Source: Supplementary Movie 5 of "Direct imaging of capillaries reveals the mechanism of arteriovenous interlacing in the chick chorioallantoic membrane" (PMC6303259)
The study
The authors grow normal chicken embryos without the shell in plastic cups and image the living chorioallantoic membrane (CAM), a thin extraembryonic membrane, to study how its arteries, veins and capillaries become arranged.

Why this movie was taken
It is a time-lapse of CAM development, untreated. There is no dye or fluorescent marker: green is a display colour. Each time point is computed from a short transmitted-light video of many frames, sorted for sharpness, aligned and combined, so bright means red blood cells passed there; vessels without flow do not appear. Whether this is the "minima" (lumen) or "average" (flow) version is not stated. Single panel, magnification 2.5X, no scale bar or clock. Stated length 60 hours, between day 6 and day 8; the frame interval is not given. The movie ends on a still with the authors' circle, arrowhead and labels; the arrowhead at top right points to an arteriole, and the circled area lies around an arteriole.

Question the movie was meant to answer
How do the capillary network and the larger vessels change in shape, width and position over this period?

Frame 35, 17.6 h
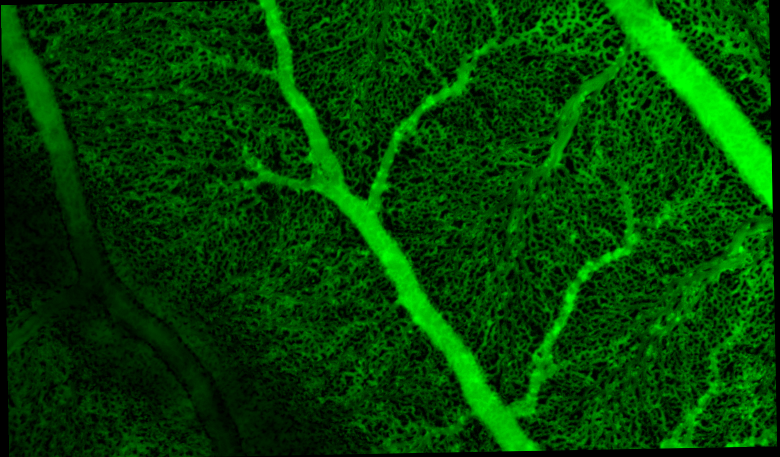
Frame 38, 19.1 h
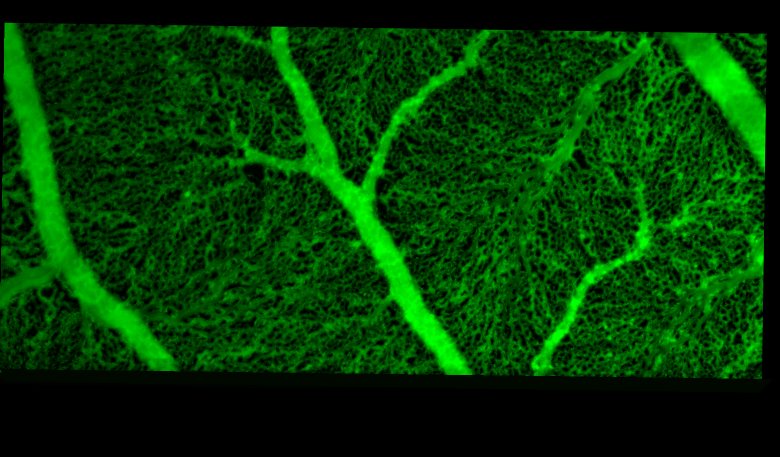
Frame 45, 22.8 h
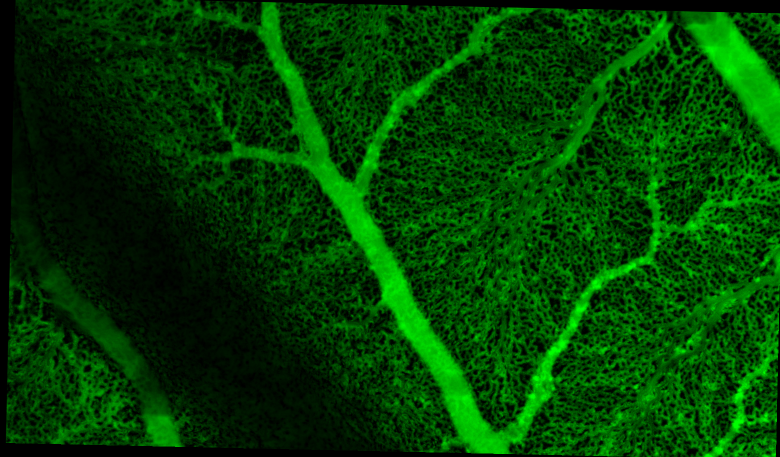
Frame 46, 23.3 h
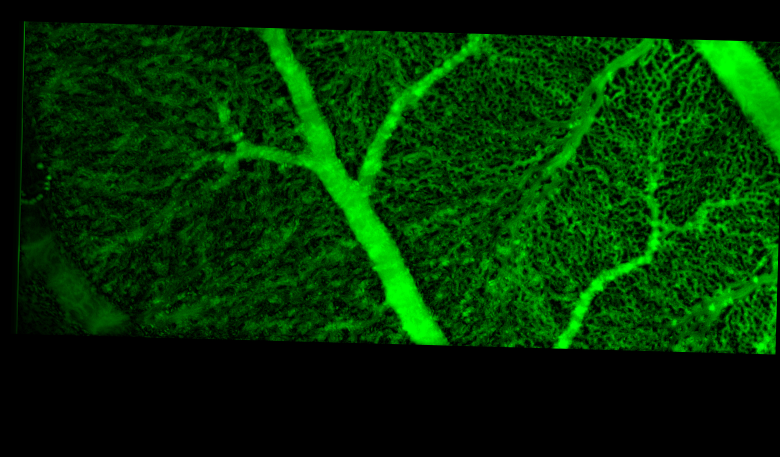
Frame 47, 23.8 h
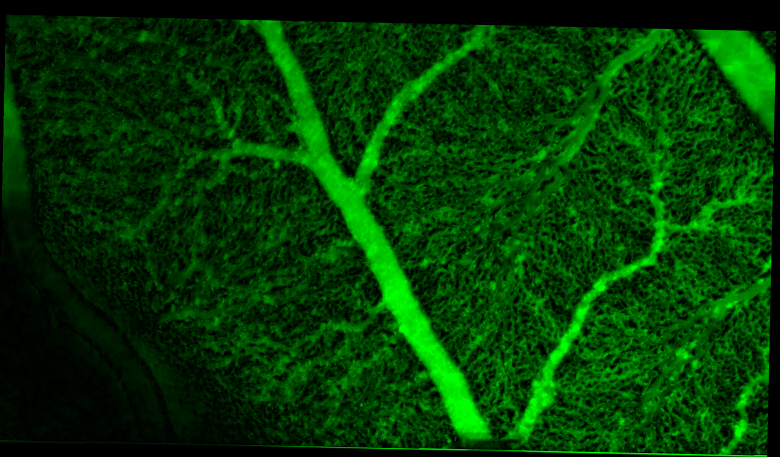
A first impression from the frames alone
The trunkward twig is visible in the plexus before its link to the parent vessel: apparent outside-in assembly. At 17.6 and 18.6 h a bright short channel lies in the mesh just beyond the elbow, with a weak or absent link to it. By 19.1 to 22.2 h a thin neck bridges the gap, and even at 22 to 25 h the neck is narrower than the part further out. The link becomes sturdy only by 29.5 h. This conflicts with the notes' general statement that stems settle before tips. Inference: a capillary segment may enlarge first where opposing pressures favour flow, with the connection to the arteriole remodelling later. Alternatively, the neck lies out of the plane and is under-detected.

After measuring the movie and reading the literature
One artery twig thickened before its root did
In the chick membrane one new small artery branch first stood out as a short wide channel a little way from its parent artery, joined to it by ordinary capillaries, and that link became a proper stem only about half a day later.

What is missing comes first: this movie has no depth, dye or flow measurement at the twig, so neither the cause nor a depth effect can be settled.

Arterioles of the chick chorioallantoic membrane arise inside a capillary mesh that already carries blood. The question was whether one twig is built from its outer part inward.

The picture is as described. At 16.6-18.6 h a short bright channel lies beyond the elbow of the lower side branch, and only capillary-width strands cross to the parent. I compared the best bright route across the gap with best routes between random mesh points in the same frame. Until about 23 h the neck is on average like ordinary mesh (group means 57-74th percentile), while the outer segment is at the 100th. The neck reaches 87 by 23-25 h and 97 by 32-34 h. The rise is noisy, and my hand-placed knee favours some early difference. The outer segment was not cut off: its link was always at least as bright as median mesh. What came late was a single stem, not a connection.

The count is small. Lag followed by catch-up is clear in 1 of 4 twigs measured, the one chosen for showing it. The lower side branch shows it at about 4-6 h but not in its first frames, and its last frame drops again. A Movie 6 twig has a multi-strand root dimmer than its segment, below the 70th percentile in 6 of 10 frames, but the root never catches up. A left twig's root and outer part rise together. By eye, the lowest right branch goes the opposite way. None of the five other movies repeats the full sequence; Movie 4 shows a related change, several root strands becoming one.

The best account is coalescence of a perfused plexus, with this twig's branching root the last part to become one channel. That is inferred from shape. The main rival is depth: the source paper shows flat, wider outer segments and rounder, narrower proximal ones. This could explain the narrow neck at 22-28 h, less well the mesh-level neck earlier.

The parts of the source paper I read do not report the order; Figs 1, 5, 6 and 7 were not opened. Coalescent angiogenesis in this same membrane is published (PMC8669669), with proximal parts ahead of distal ones. What remains new is one arteriole twig with a lagging root, a modest possible exception. Testing it needs many twigs aligned to onset, with depth imaging.

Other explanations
1. Depth or optics (30%): the root dips below the plane, or is round while the outer part is flat and wide; the paper reports flat distal segments 15-30% wider than proximal ones. FOR: explains a narrower neck at 22-28 h; hot spots at the knee may be vertical 'chimneys'. AGAINST: at 16-20 h the neck is at mesh level with in-plane capillaries sharp across the gap. The deciding test, depth imaging, cannot be run on this movie.
2. Pre-existing stem temporarily obscured or lost (10%): a strand leaves the parent at frame 22. FOR: similar place. AGAINST: capillary calibre only; correspondence not proved.
3. Landmark, crop or registration artefact (5%): knee placement favours an early difference, and frames 32-34 are cropped. AGAINST: the pattern is visible without landmarks over 35-45 and fades later under the same placing.
4. First reader's cause, opposing pressures favouring flow at that spot: untested.

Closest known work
Nearest, opened: PMC8669669, coalescent angiogenesis in the chick CAM, up to 33 h. SAME: wider preferential pathways emerge inside a perfused mesh, parallel capillaries fuse, tissue islands vanish; it says this gives arterial and venous trees. DIFFERS: its described sequence is for a venule, and it states that early phases are distal and later ones proximal. Left as new: one arteriole twig whose junction lagged the stretch just beyond it.
PMC6303259 (source, opened): flat wide distal arteriole segments and delamination; no root-versus-segment timing.
PMC6026200 (abstract only): zebrafish caudal plexus intussusception; not this order.
PMC4401649 (abstract only): zebrafish vessel pruning; not this order.
Chick yolk-sac work on arterial side branches is only remembered; the search did not return it.

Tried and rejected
A whole-image run of the path measurement printed nothing; rerun on crops.
Outside-in as a general rule: rejected.
- Lower side branch, neck/segment percentile: frames 2-6 75/85, 91/80, 60/59, 40/76, 74/94, so no consistent lag; frames 8-13 32/79, 68/100, 71/82, 46/92, 71/98, 64/95, lag; frames 14, 16, 18 88/91, 89/98, 92/100, caught up; but frame 20 71/100.
- Left lower twig, frames 56-73: percentiles 72/82 to 90/81, contrast 0.30/0.41 to 0.70/0.61. Rise together; against.
- Movie 6 twig, frames 1, 2, 3, 5, 6, 7, 9, 10, 11, 12: root 64, 79, 82, 54, 52, 89, 61, 96, 66, 59; segment 86, 96, then 100. Lag without catch-up.
- By eye only: inner twig mixed; lowest right branch root first, opposite; Movie 8 ambiguous, glare and crop.
True disconnection: rejected for the main twig. Not shown for the others: path minima fall below mesh median in side-branch frames 4, 5, 8, 12 and left-twig frames 56, 60, 62, 73. The last is a mature root, so that minimum is unreliable there.
Not possible here: depth imaging, dye, flow at this twig, onset-aligned census of many twigs.

